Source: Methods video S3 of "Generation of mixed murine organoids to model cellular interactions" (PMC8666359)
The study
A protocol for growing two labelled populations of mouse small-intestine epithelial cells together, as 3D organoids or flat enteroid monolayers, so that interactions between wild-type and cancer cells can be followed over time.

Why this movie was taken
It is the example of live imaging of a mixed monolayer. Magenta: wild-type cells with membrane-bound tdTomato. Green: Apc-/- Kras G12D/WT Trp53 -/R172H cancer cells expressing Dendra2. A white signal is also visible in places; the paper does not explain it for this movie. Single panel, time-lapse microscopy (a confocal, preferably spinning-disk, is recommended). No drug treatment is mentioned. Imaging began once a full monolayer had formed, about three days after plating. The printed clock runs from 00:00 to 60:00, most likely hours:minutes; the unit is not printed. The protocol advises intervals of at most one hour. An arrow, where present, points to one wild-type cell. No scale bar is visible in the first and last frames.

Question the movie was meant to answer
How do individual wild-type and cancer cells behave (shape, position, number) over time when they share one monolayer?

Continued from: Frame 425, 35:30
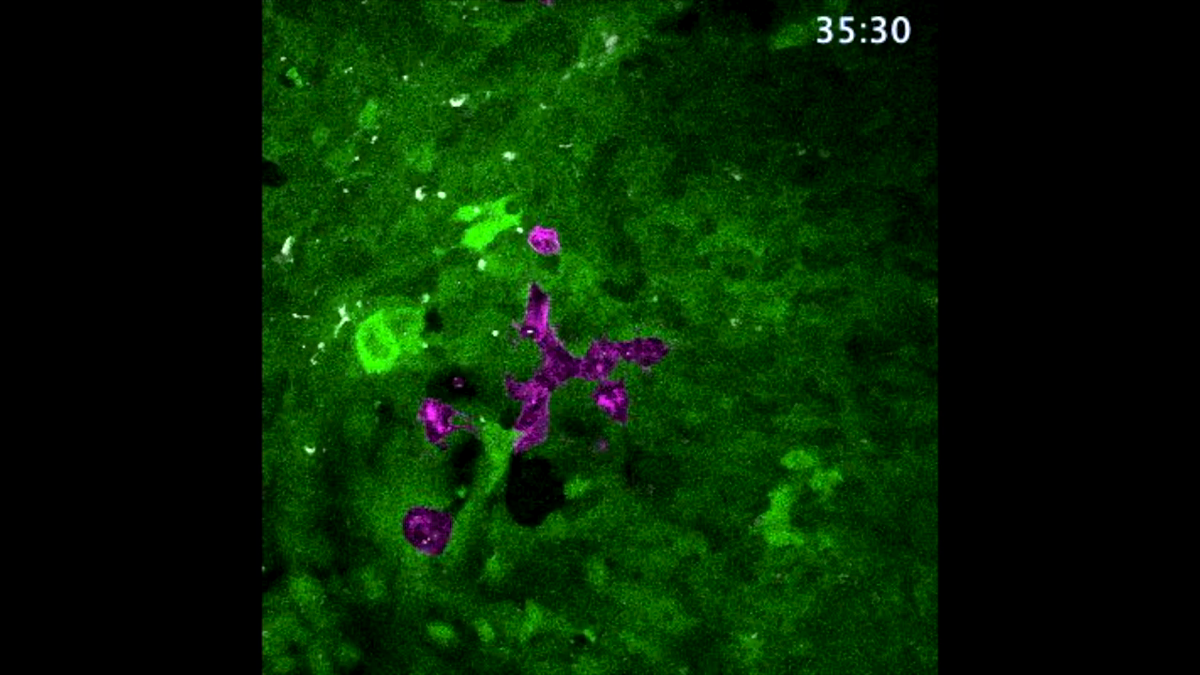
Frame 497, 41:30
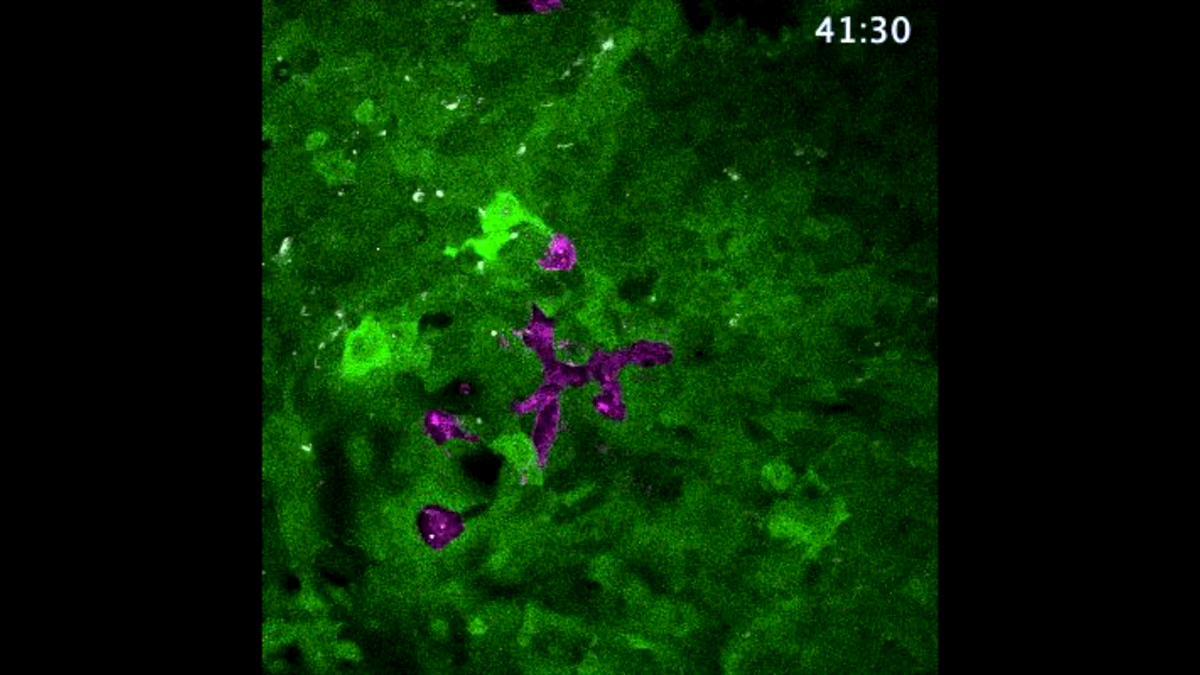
The freed wild-type cell survives close contact with a cancer cell. It shrinks to a small, ragged outline by 37:30, then spreads and smooths from 38:30 as the bright cancer cell extends an arm to its edge. Still intact at 41:30 and about 40% larger than at 35:30, it has probably regained adhesion. Contact alone has not killed it so far, though the two may only overlap. The other wild-type cells go the opposite way: the group loses about a fifth of its visible area over these six hours, and the isolated cell and outlying cell also shrink.

The large dark space below the group rounds up and closes abruptly between 37:45 and 38:30, with Dendra2 signal taking its place, so cancer cells probably spread into it or an overlying body left. The group's lower cell then slims into a spindle as the neighbouring cancer cell shortens and rounds against it, suggesting squeezing or foot retraction. The lower-side cell visibly rejoins the group, so its detachment was temporary or only apparent, while the upper arm shortens again.

The distant cancer cell re-forms a ring around its cavity by 36:30, and the cavity then shifts, splits and largely fills in by about 41:15, which argues against the earlier suggestion of fragmentation. No tracked wild-type cell is clearly lost or divides.

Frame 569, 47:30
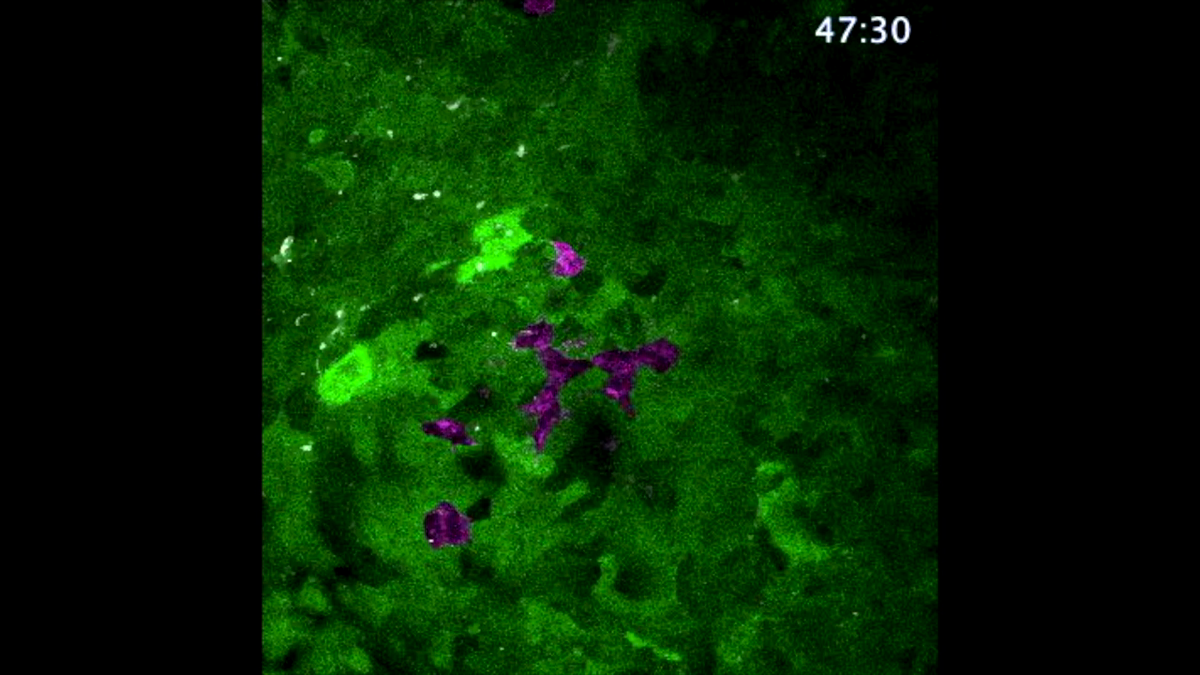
The wild-type group is repeatedly breaking and remaking its internal contacts. Its upper cell sends a point toward the freed cell by 43:30. A small Dendra2-rimmed body with tdTomato-bearing specks lies in the crook between the upper and right-hand cells until about 43:45, probably part of a cancer cell or debris. It flattens as the upper cell pulls in and parts from the cell below at 44:30, with Dendra2 signal between them and a thin tdTomato strand running sideways. By 46:30 a neck rejoins them, so contraction probably opened a weak junction that protrusion then restored, unless the link had only left focus. By 47:30 the right-hand cells are held by a narrow neck.

The freed cell survives after the bright cancer cell withdraws its arm by about 44:30, which further weakens the idea that this contact is lethal. That cancer cell compacts, and its opposite process becomes visually separate by 45:30, perhaps left by retraction.

The isolated wild-type cell slims into a spindle and covers about a third less area than at 41:30; the group also keeps shrinking. A dark space opens below the group beside a few tdTomato specks, which are the last residue of the arrowed cell, so its debris is not fully cleared even 30 hours after the collapse. The distant cancer cell's cavity reopens by 45:15 and its body becomes an elongated strip. No tracked wild-type cell is clearly lost or divides.

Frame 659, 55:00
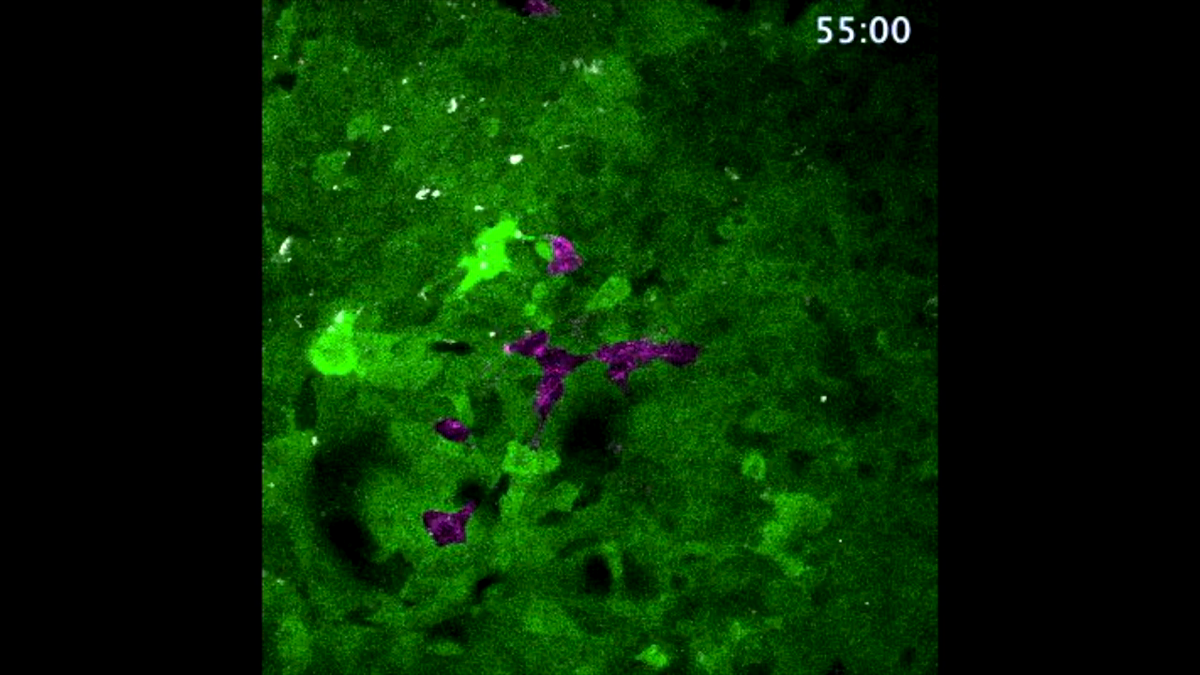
The surviving wild-type cells stay in the sheet but keep getting smaller: since 47:30 the group has lost about a fifth of its visible area and the isolated cell more than a third, with no clear loss of a separate cell and no division. Steady shrinkage without fragmentation suggests compression, detachment or loss of cell volume, though part of each cell could have left the focal plane. The freed cell is the exception and keeps its size.

The group's right-hand cells stretch outward from about 51:15 into a long strip, yet the narrow neck behind them holds. The lower cell slims to a fine tail ending at a cancer cell, as if its foot remains anchored while its body contracts. The outlying cell, compact until 52:30, pushes out a blunt arm beside the dark space by 53:45, showing renewed protrusive activity. The isolated cell becomes three-cornered, then draws in to a small oval.

The bright cancer cell reaches the freed cell again by 48:45, and at 55:00 a Dendra2 lobe lies against it; the freed cell is still intact. The other bright cancer cell extends a foot, then withdraws it by 55:00 and extends the opposite way.

A broad, soft-edged dark arc deepens beside the isolated and outlying cells, perhaps because the sheet is buckling out of focus or thinning.

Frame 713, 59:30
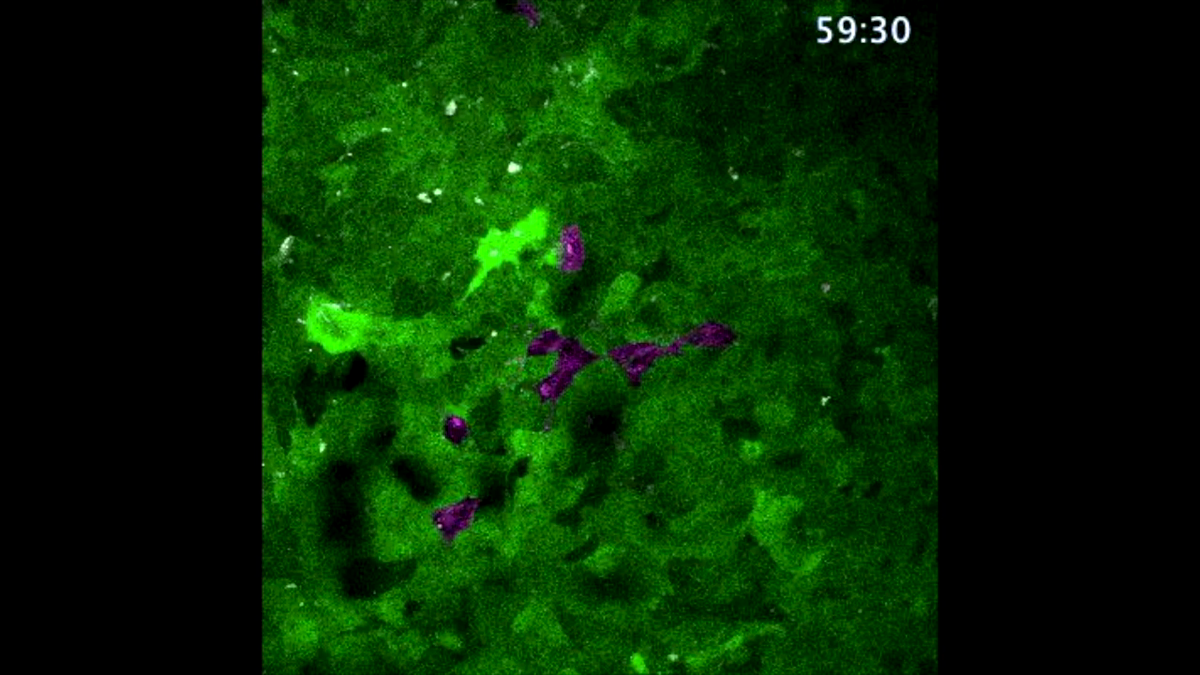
The wild-type group is being pulled into a beaded chain. Its right-hand cells keep stretching outward, and a second waist sets off a rounded outermost bead by about 55:45 and then lengthens; the neck behind them thins to a barely visible strand but is not clearly broken. The small lower-side cell can no longer be told apart from its neighbour, so cell number inside the group is uncertain. The lower cell's body shortens while specks of membrane tdTomato stay where its tail ended, probably membrane left at old adhesions as actomyosin contracts.

The isolated cell is a pointed spindle until 58:00, then rounds into a small, smooth ball, likely by losing adhesion. It now covers only about a tenth of its area at the start, so it may be close to elimination, but its fate is open. The outlying cell withdraws its arm.

The bright cancer cell replaces its thin arm with a broad lobe after 57:15, and the freed cell narrows beside it, possibly squeezed, but stays intact. The distant cancer cell's cavity reopens at 55:45 and closes by 58:45.

The dark arc breaks into separate patches, suggesting local gaps or folding. Among the wild-type cells that can be followed singly, the arrowed one remains the only clear loss, with no clear division; the rest persist, much smaller than before.

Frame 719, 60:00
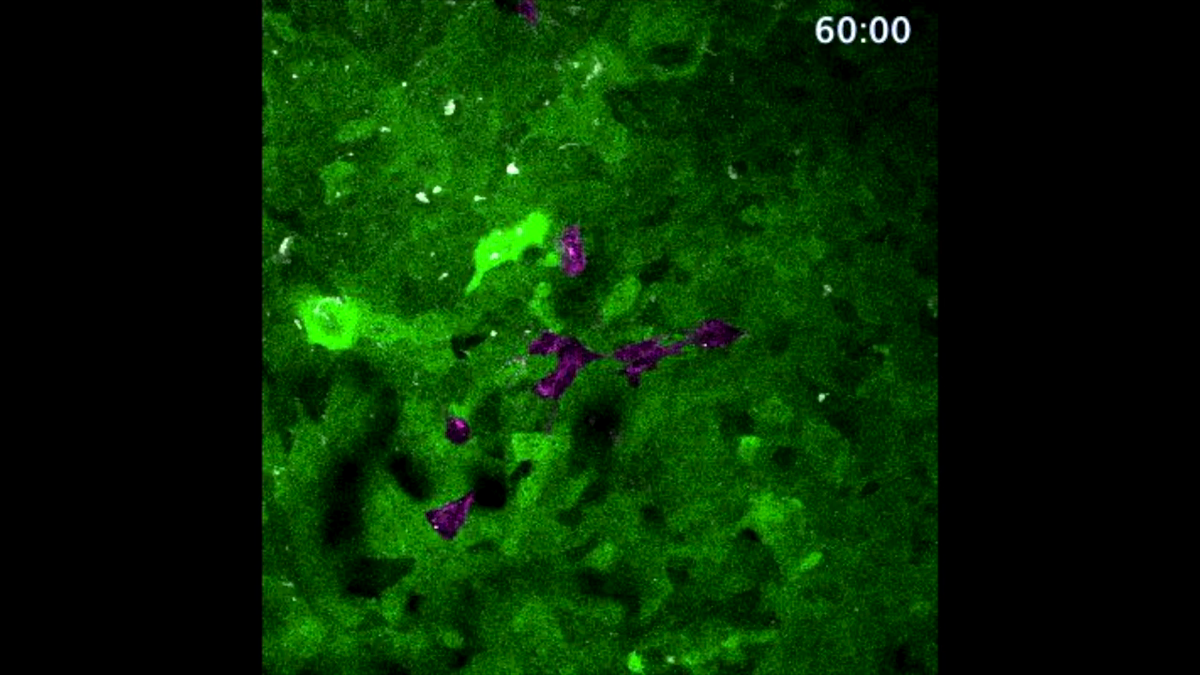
The wild-type group is still under tension but ends the movie connected. Its outermost cell moves slightly farther out, and the waist behind it thins into fine parallel strands of membrane tdTomato, as expected when a junction is stretched and only a few adhesions hold. The neck nearer the group's centre survives as a faint thread.

The outlying cell sharpens into a triangle, its point at the edge of a dark space that rounds and deepens, suggesting traction or deformation there. The isolated cell stays a small, intact ball with Dendra2 signal against it, its fate unresolved. The bright cancer cell smooths its fringed edge and shortens its tail, while the freed cell beside it remains intact.

The dark arc's patches partly rejoin into a soft band, favouring folding or focus over permanent gaps.

Overall, the wild-type population has shrunk far more than it has lost visible cells: its area has fallen to about a quarter of that at the start, with one clear loss, probably by death, and no clear division. This is what cell competition looks like in related mixed monolayers, where wild-type cells fall in both size and number (PMC8278394), although one field cannot prove the cause.

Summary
Wild-type cells lose ground in this sheet mainly by shrinking: their visible area stays steady for about eight hours, then falls to roughly a quarter of its starting value by 60:00, although only one separate cell is clearly lost. They stay attached by adhesion to neighbours and substrate, while protrusion and probably actomyosin contraction reshape them among motile cancer cells. From 00:00 to 11:00 they draw in long extensions, and their connected group becomes a chain with narrow necks. The arrowed cell contracts sharply at 14:15–15:00 and is a small remnant by 16:30, most likely through apoptosis, perhaps with extrusion; a trace of it stays visible beyond 47:30. A stretched cell's tether breaks by 17:45. This cell rounds into a sphere by 28:00, becomes angular by 31:45 and survives repeated apparent contact with a bright cancer cell, so rounding was not a commitment to death. The group parts and rejoins at 44:30–46:30, then stretches into a beaded chain still joined by thin strands at 60:00. The isolated cell ends as a small ball, its fate open. Cancer cells repeatedly extend, retract and reorient. One bright cancer cell rounds into a ball by 09:30 and disappears abruptly at 14:30–14:45, so cancer cells are lost too.

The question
The movie answers the question partly. Shape and size are clear: wild-type cells change from broad, spread forms (00:00) to necked, rounded or beaded ones (11:00, 28:00, 60:00), the group falling to about a third of its area between 11:00 and 60:00 and the isolated cell to about a tenth of its starting area, while bright cancer cells keep changing form. Position is fairly clear: wild-type cells shift and exchange contacts but mostly stay local, and another first touches the field edge around 26:45. Number is only partly answered: one tracked wild-type cell is lost (14:15–16:30), none clearly divides, and cells inside the group cannot be counted to the end. Crowded, uneven Dendra2 signal prevents counting cancer cells or their divisions. In related work, pure cultures reach a stable monolayer, whereas wild-type cells mixed with cancer cells lose area, size and number, with more apoptosis (PMC8278394). The shrinkage here fits that, but one field without a wild-type-only control cannot establish cell competition.

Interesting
1. Wild-type area falls about fourfold with few visible losses, and the freed cell, which keeps its size after 28:00, is an exception. Cancer cells may be compressing survivors, or the survivors may be contracting, losing volume or leaving the focal plane. Confidence is high for shrinkage in the imaged plane, low for cause. Z-stacks with a nuclear marker, compared with wild-type-only sheets, would separate volume loss from reshaping.

2. The freed cell rounds after its tether breaks, then becomes angular again (17:45–31:45). Rounding may be a reversible loss of adhesion. Confidence is high for the shape sequence, moderate for the explanation. E-cadherin and focal-adhesion reporters, a caspase sensor and laser cutting of tethers would test it.

3. A distant cancer cell's cavity repeatedly opens and fills (open at 28:00, filled at 42:45, open at 45:15 and 55:45, filled at 58:45). It could be a fluid vacuole, an engulfed or unlabelled cell, or a focus effect. Confidence is low. Volumetric imaging with membrane, lysosome and extracellular-fluid dyes would distinguish these.

